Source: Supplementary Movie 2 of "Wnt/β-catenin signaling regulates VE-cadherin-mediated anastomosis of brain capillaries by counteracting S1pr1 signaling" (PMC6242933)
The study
The authors film hindbrain capillaries (central arteries, CtAs) forming in living zebrafish embryos, and manipulate Wnt signalling at chosen times and in chosen cells to test what it does there.

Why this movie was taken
It is part of the basic description of Wnt activity, using a reporter. The embryo is Tg(14TCF:loxP-STOP-loxP-dGFP); (kdrl:cre), untreated. Cre is made in endothelial cells and removes the STOP there, so only those cells should be able to report. Destabilised GFP (half-life about 2 h) marks active Wnt signalling; it is presumably the white/grey channel. Red is membrane mCherry in endothelial cells (kdrl:ras-mCherry). Fine white specks spread over the whole field may be noise. Single panel, confocal, dorsal view, anterior probably left (the description is cut off). Starts around 28 h post fertilization; stacks every 20 min. The tiny clock seems to run from 1:20 to 8:40 (h:min), which fits 23 frames. Scale bar at lower left, value not legible. No vessels are labelled.

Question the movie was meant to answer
Where and when, if at all, is Wnt reporter signal seen in endothelial cells while the hindbrain vessels develop?

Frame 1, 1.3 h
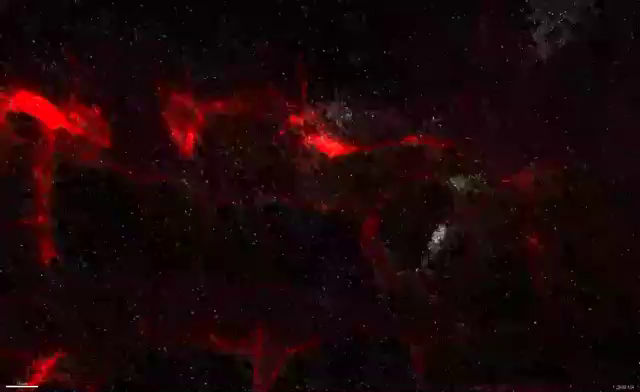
The developing hindbrain is being vascularised from outside. In zebrafish, endothelial cells leave the paired primordial hindbrain channels at the sides of the brain and sprout inward as central arteries, many of them joining the basilar artery; between 28 and 32 hpf the channels also send ventral links to that artery outside the brain (PMC4456509), so the earliest branches need not all be central arteries. Neural tissue supplies VEGF and Wnt ligands. In endothelial cells, Wnt stabilises β-catenin, which acts with TCF on target genes linked to angiogenesis and blood-brain barrier properties. Here Cre restricts the TCF reporter to the kdrl lineage, and GFP's roughly 2 h half-life means the signal should fade within hours of the pathway turning off, with some lag for GFP to mature at onset.

About 29 hpf, if the clock counts from 28 hpf, the network is still sparse. mCherry marks a discontinuous longitudinal vessel, probably one channel, with a long process extending inward from its anterior part. A faint forked line toward the opposite side belongs to another vessel or sprout, not identified.

Wnt reporting is already present but restricted to a few cells. One is an mCherry-rich cell midway along the presumed channel, where GFP overlaps the membrane label and spreads to its lateral side. The others are one bright elongated cell beside a dim inward branch and weaker patches. These overlap poorly with mCherry, so their endothelial identity remains uncertain. Most mCherry-positive endothelium shows none, in line with another TCF reporter seen in only a subset of channel cells from 26 hpf (PMC4456509).

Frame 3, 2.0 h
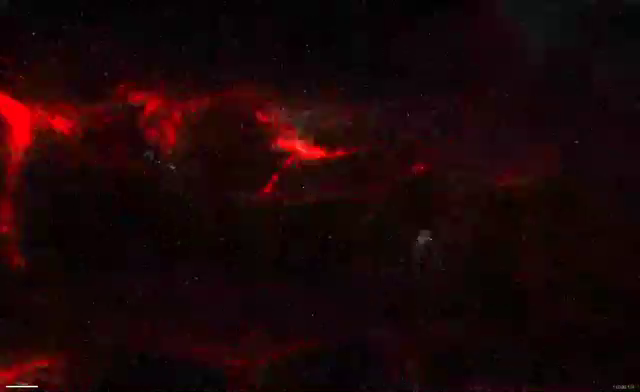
Endothelial cells are remodelling their contacts faster than they are lengthening the network. The bright cell midway along the presumed channel puts out a thin inward process, faint at first and distinct by 2.0 h, while its long process along the vessel shortens. This looks like a migrating cell redirecting its protrusions toward the brain, probably along a VEGF gradient, though whether it will become a central artery is open. Anteriorly, faint mCherry now spans the gap to the neighbouring cell group, so separate segments may be linking up. The established anterior inward branch does not clearly lengthen.

No widespread Wnt activation appears, but the cell redirecting inward keeps GFP within its mCherry-rich body, so the pathway is or was recently active in a cell starting to sprout. The isolated reporter cell dims by more than half, and a patch near the channel disappears. With a 2 h half-life, complete shutoff would still leave about 80% of the GFP after 40 min; since the adjacent mCherry branch vanishes too, a change in depth or detection is likelier. A few GFP specks below the second cell group remain ambiguous.

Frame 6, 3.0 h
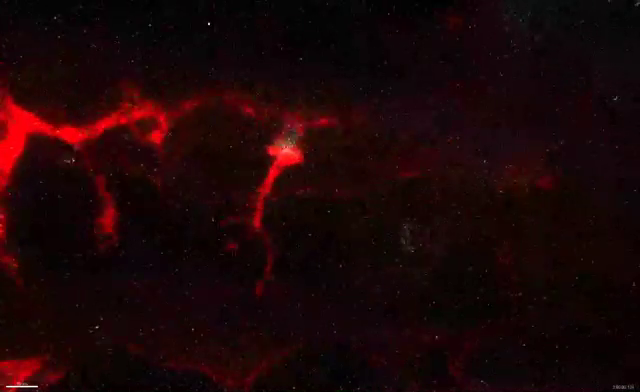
Angiogenic sprouting is now under way. The cell midway along the presumed channel pulls in its posterior process while its inward process roughly triples in length, supporting the idea of redirected migration. Its front forks by 2.3 h; by 3.0 h one arm has advanced well ahead and the other has thinned to fragments, as expected when a tip cell explores with several protrusions and keeps one, probably along a VEGF gradient.

Anteriorly, endothelial cells close the gap in the longitudinal vessel by 2.7–3.0 h, though continuous mCherry doesn't prove a lumen. A second sprout becomes visible at 2.3 h, bulky at its front, and by 3.0 h a thin strand ties it to the newly joined vessel. Neither sprout has reached a partner.

Wnt reporting stays focal and strengthens in the longer sprout. GFP fills the mCherry-rich cell body at its base and is brightest at 3.0 h, during outgrowth, though little reaches the thin shaft. This fits a Wnt-responsive endothelial cell leaving the channel; in mosaic zebrafish brains, Gpr124/Reck-dependent Wnt signalling is needed by the cells that lead such sprouts (PMC4456509). The second sprout shows none. The isolated patch halves in an hour, faster than GFP decay alone would allow, so depth probably contributes.

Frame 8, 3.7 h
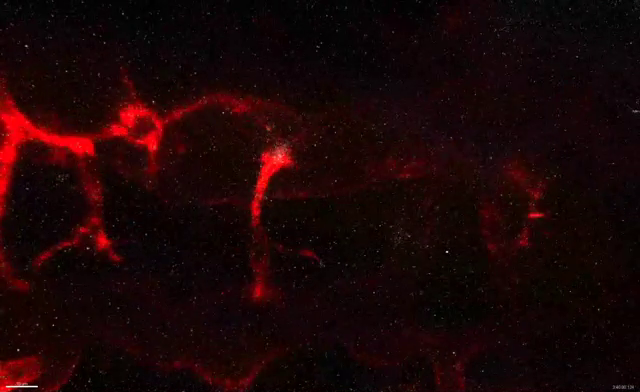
Endothelial tip cells have switched from advancing to probing. The longer sprout's leading end holds its position while its shaft thickens, suggesting that cytoplasm or a following cell is filling in behind it, and by 3.7 h it sends a thin side arm posteriorly. The anterior sprout also barely advances up to 3.3 h, then its compact front splits into two arms. One points toward the end of the established anterior inward branch, which curves slightly toward it; this could precede anastomosis, but a gap remains. Behind the sprouts, the longitudinal vessel thins beside the ring of endothelium while the arc posterior to the ring becomes more distinct, so connections are still being reshaped.

Wnt reporting remains strongest at the longer sprout's base, inside the mCherry-rich body, and weak GFP now also shows along the upper shaft. Since cytoplasmic GFP spreads through a cell, the sprouting cell itself, rather than a neighbour, is probably the one reporting. The body's small inward shift is shared by the neighbouring ring, so it is mostly whole-tissue drift and not migration. The anterior sprout forks without clear GFP, so detectable reporter is not required for this behaviour, though weak or recent signalling could be missed. The isolated patch is nearly gone.

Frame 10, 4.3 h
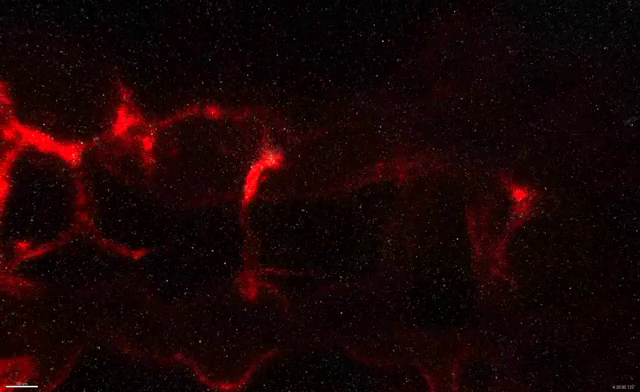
Endothelial cells have moved from probing to making connections. The anterior sprout's forward arm lengthens as a broken strand, and by 4.3 h its mCherry runs up to the established anterior inward branch. This is probably the first contact of an anastomosis, strengthening the earlier suggestion, though neither a stable junction nor a lumen is shown. Its other arm grows posteriorly, so both arms of the fork still persist.

The longer sprout's leading end still holds its place. Its mid-shaft side arm breaks up and is lost, while new fine processes emerge near the tip, as in a tip cell sampling its surroundings. At its base, mCherry spots and then a faint strand link it to the arc of the longitudinal vessel, perhaps securing its supply route. Farther posterior, another endothelial group becomes brighter and extends inward.

GFP in the longer sprout's base declines to about 60% of its 3.7 h level by 4.3 h, close to what a 2 h half-life allows if Wnt input is falling, and weak GFP remains along the upper shaft. Wnt reporting thus accompanies this sprout while it probes, whereas the anterior sprout's contacting arm shows none distinguishable from noise. The reporter therefore marks some sprouts and not others, either because signalling differs or because detection or recombination does.

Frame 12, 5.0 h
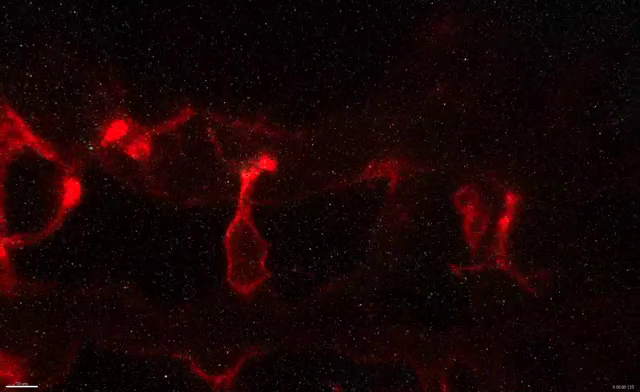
The anterior sprout's first contact is maturing into a vessel connection. Its posterior arm shrinks to a stub by 4.7 h and is gone by 5.0 h, while the contacting arm thickens into a smooth arc carrying a bulky endothelial body, so the fork resolves to one arm. In other sprouts, contact suppresses tip behaviour, which probably explains the retraction.

The longer sprout's leading part opens from a narrow strand into an mCherry-outlined chamber by 4.7 h, which widens by 5.0 h as its fine processes disappear. This could be a blind lumen inflating, a tip cell swelling before division, or two strands enclosing a space; no division or flow is shown. More posteriorly, two arms become distinct and extend inner processes, one toward the other arm. Beside the newly closed loop, the strand to the neighbouring cell group fades and those cells become compact.

Wnt reporting persists in the longer sprout while the chamber opens: GFP at its base is still strong at 4.7 h and halves by 5.0 h, but stays above noise. A second reporter patch appears at 4.7 h just lateral to the fading strand, beside the compacting cells, and shrinks to a faint point by 5.0 h. It barely overlaps mCherry, so it may be a channel endothelial cell with little membrane label. The contacting arc itself shows none.

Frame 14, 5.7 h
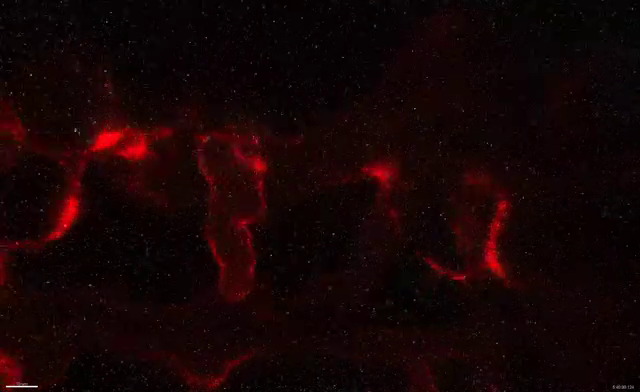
The longer sprout is opening into what looks like a tube. The chamber seen near its tip no longer ends at a narrow neck: by 5.3 h two mCherry-lined walls run from the longitudinal vessel to a blunt inner end, with a notch in the posterior wall, and they remain at 5.7 h. This favours lumen expansion over tip-cell division, probably driven by fluid pressure from the parent vessel, as hydrostatic pressure does in other vessels (PMC11841990), although two parallel strands could look similar, no flow is shown, and a connection at another depth could be missed. The tip scarcely advances, so the sprout is widening rather than lengthening.

Anteriorly, the strand between the new loop and the neighbouring cell group strengthens. The loop's endothelial body elongates along its arc as the older anterior link fades, perhaps rerouting the connection. Posteriorly, one arm's inner process reaches toward its neighbour while staying tied to its own arm by a thin, dim strand.

GFP at the opening sprout's base is confined at 5.3 h to the lateral end of its anterior wall and is close to noise by 5.7 h. Wnt reporting therefore runs out as the lumen-like space reaches the base, although spreading of the cell into thin walls would also dilute GFP. Faint GFP remains beside the anterior cell group, near the strengthening strand.

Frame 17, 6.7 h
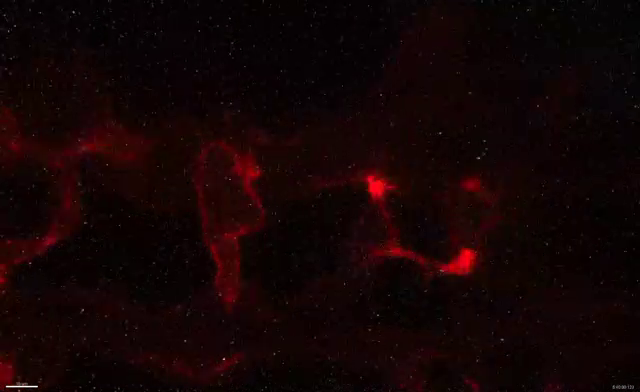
Endothelial cells of the two posterior arms are joining into a second loop. By 6.0 h the inner process of the rear arm reaches the other arm, and faint but unbroken mCherry runs between them; by 6.3 h it forms a clearer bridge. The elongated cell in the rear arm then shortens, loses its posterior process and concentrates at the bridge, probably migrating into the new connection. A short process projects anteriorly beyond the junction, so sprouting may continue from there.

The longer sprout's lumen-like space bulges near its base by 6.3 h, then its inner part narrows by 6.7 h to about two thirds of its 5.7 h width as its walls draw together. This suggests a pressure-sensitive, still unstable lumen, though focus could contribute. Anteriorly, the loop's bulky body gives way to a broader, more even band, perhaps as cells spread along a forming tube.

GFP at the longer sprout's base is now indistinguishable from noise, so this sprout keeps its lumen-like space without detectable Wnt reporting. A small cluster of specks lateral to the posterior arms lies off the mCherry vessels and is too small to be a cell, and the patch beside the anterior group has faded almost to noise. The second connection forms without clear Wnt reporting.

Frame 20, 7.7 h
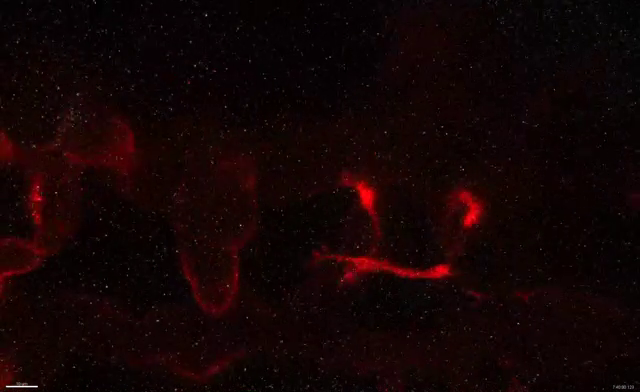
The longer sprout's endothelium is reopening its inner end. The tip is narrowest at 7.0 h, turns blunt by 7.3 h and becomes a broad, rounded pouch by 7.7 h, roughly three times wider than at 7.0 h. This fits a blind lumen inflated by pressure from the parent vessel, though no flow is visible. Anteriorly, two mCherry-lined walls now separate along the inner part of the loop, perhaps as it too becomes a tube about 3 h after its first contact.

In the posterior loop, the compact corner cell stretches along the bridge, supporting migration into the connection. Beyond the junction, the anterior process lengthens and a second short branch appears, so this bridge is still sprouting. The rear arm's lateral cell elongates toward the bridge, but only faint mCherry links them; that side may be stretched thin or not securely joined.

GFP remains undetectable along the opening sprout and bridge. Faint grainy GFP is seen again beside the anterior vessel from 7.0 h, spreading along its lateral side by 7.7 h, where a patch showed at 4.7 h. This probably reflects a continued or renewed Wnt response at that site, perhaps in the same cell, but it is weak and overlaps mCherry poorly.

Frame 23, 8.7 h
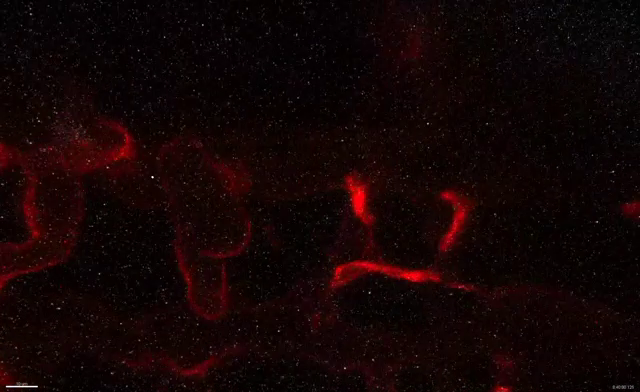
Endothelial cells are merging lumen spaces and choosing new sprouting directions. In the anterior loop, the wall between the inner pouch and the opening arc disappears by 8.3 h, leaving two continuous mCherry-lined walls around the bend. This strengthens the case for a tube, though no flow is shown. In the longer sprout, an mCherry fold enters from the posterior wall and partly divides the base from the narrower inner end, perhaps a buckled wall or an overlapping cell.

On the posterior bridge, the anterior process retracts by 8.3 h as its sibling extends inward; that arm is faint and broken by 8.7 h. The rear arm's cell stretches toward the bridge, whose other end nears a thin posterior strand, but neither joint is clearly closed.

GFP beside the anterior vessel clearly exceeds noise at 8.3 h, supporting local Wnt reporting, probably endothelial given Cre. It dims by 8.7 h, faster than a 2 h half-life allows, so depth or detection contributes. The new connections still show none.

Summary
Zebrafish endothelial cells build the hindbrain network by sprouting inward from vessels along the brain's side, probably guided by VEGF, then joining sprouts and opening them into tubes. From 1.3 to 3.0 h, one Wnt-reporting cell midway along the presumed primordial hindbrain channel withdrew its posterior process and sent a long sprout inward, while a second sprout appeared anteriorly. The anterior sprout forked, reached the older inward branch at about 4.3 h and kept only the contacting arm by 5.0 h. The longer sprout formed an mCherry-outlined chamber by 4.7 h, which became a tube-like space by 5.3 h, narrowed at 6.7–7.0 h and reopened by 7.7 h. Two posterior arms joined through a bridge at 6.0–6.3 h, and cells moved into it, although its ends were not clearly secured at 8.7 h. The anterior loop was double-walled from about 7.3–7.7 h and continuous around its bend by 8.3 h. Neither blood flow nor complete lumens were demonstrated.

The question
The movie answers this partly. Wnt reporting was sparse and local. The best endothelial case is the longer sprout: GFP overlapped mCherry in its cell body from 1.3 h, was brightest at 3.0 h during outgrowth, extended weakly into the upper shaft at 3.3–4.7 h, declined through 5.3 h and reached noise by about 6.0 h, as the tube-like space opened to its base. A second site beside the anterior vessel reported at 4.7 h, weakly afterwards, and most strongly at 8.3 h. Isolated early patches were gone by about 4 h. The anterior sprout, the contacts and the bridge showed none. In the companion movie with Cre in all cells, sprouts are also reporter-positive during growth and dim around lumen opening, and its description states signal until lumen formation. Absent GFP here does not prove absent signalling: recombination may be incomplete, GFP maturation lags, noise is high and depth varies. One embryo cannot establish a general timetable.

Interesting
First, GFP accompanied the longer sprout's growth, was still present when its chamber appeared, and was lost as the space reached its base. Wnt may be turned down as a sprout becomes a tube, or GFP may only be diluted into thin walls, since mCherry dimmed too. The anterior sprout forked without GFP, and other movies of the study are described as showing normal sprouting but impaired joining when Wnt is inhibited, so the signal need not drive outgrowth. Confidence is moderate for the timing, low for the cause; a nuclear endothelial marker, a ratio of reporter to a stable GFP-independent marker, and more sprouts would test this.

Second, the chamber widened, narrowed and reopened, while a notch present in its posterior wall from 5.3 h became a fold by 8.7 h. This could reflect unstable, pressure-driven inflation, with the fold marking a boundary between cells. I am fairly confident of the shape changes but not their cause; dye angiography, a junction marker and blocking the heartbeat could separate these explanations.

Third, several GFP patches, early ones and the one beside the anterior vessel, barely overlapped mCherry. They could be endothelial cells with weak mCherry, or non-endothelial cells after unexpected Cre activity. Identity is uncertain; a Cre lineage reporter, a second endothelial marker and Cre-negative siblings would help.

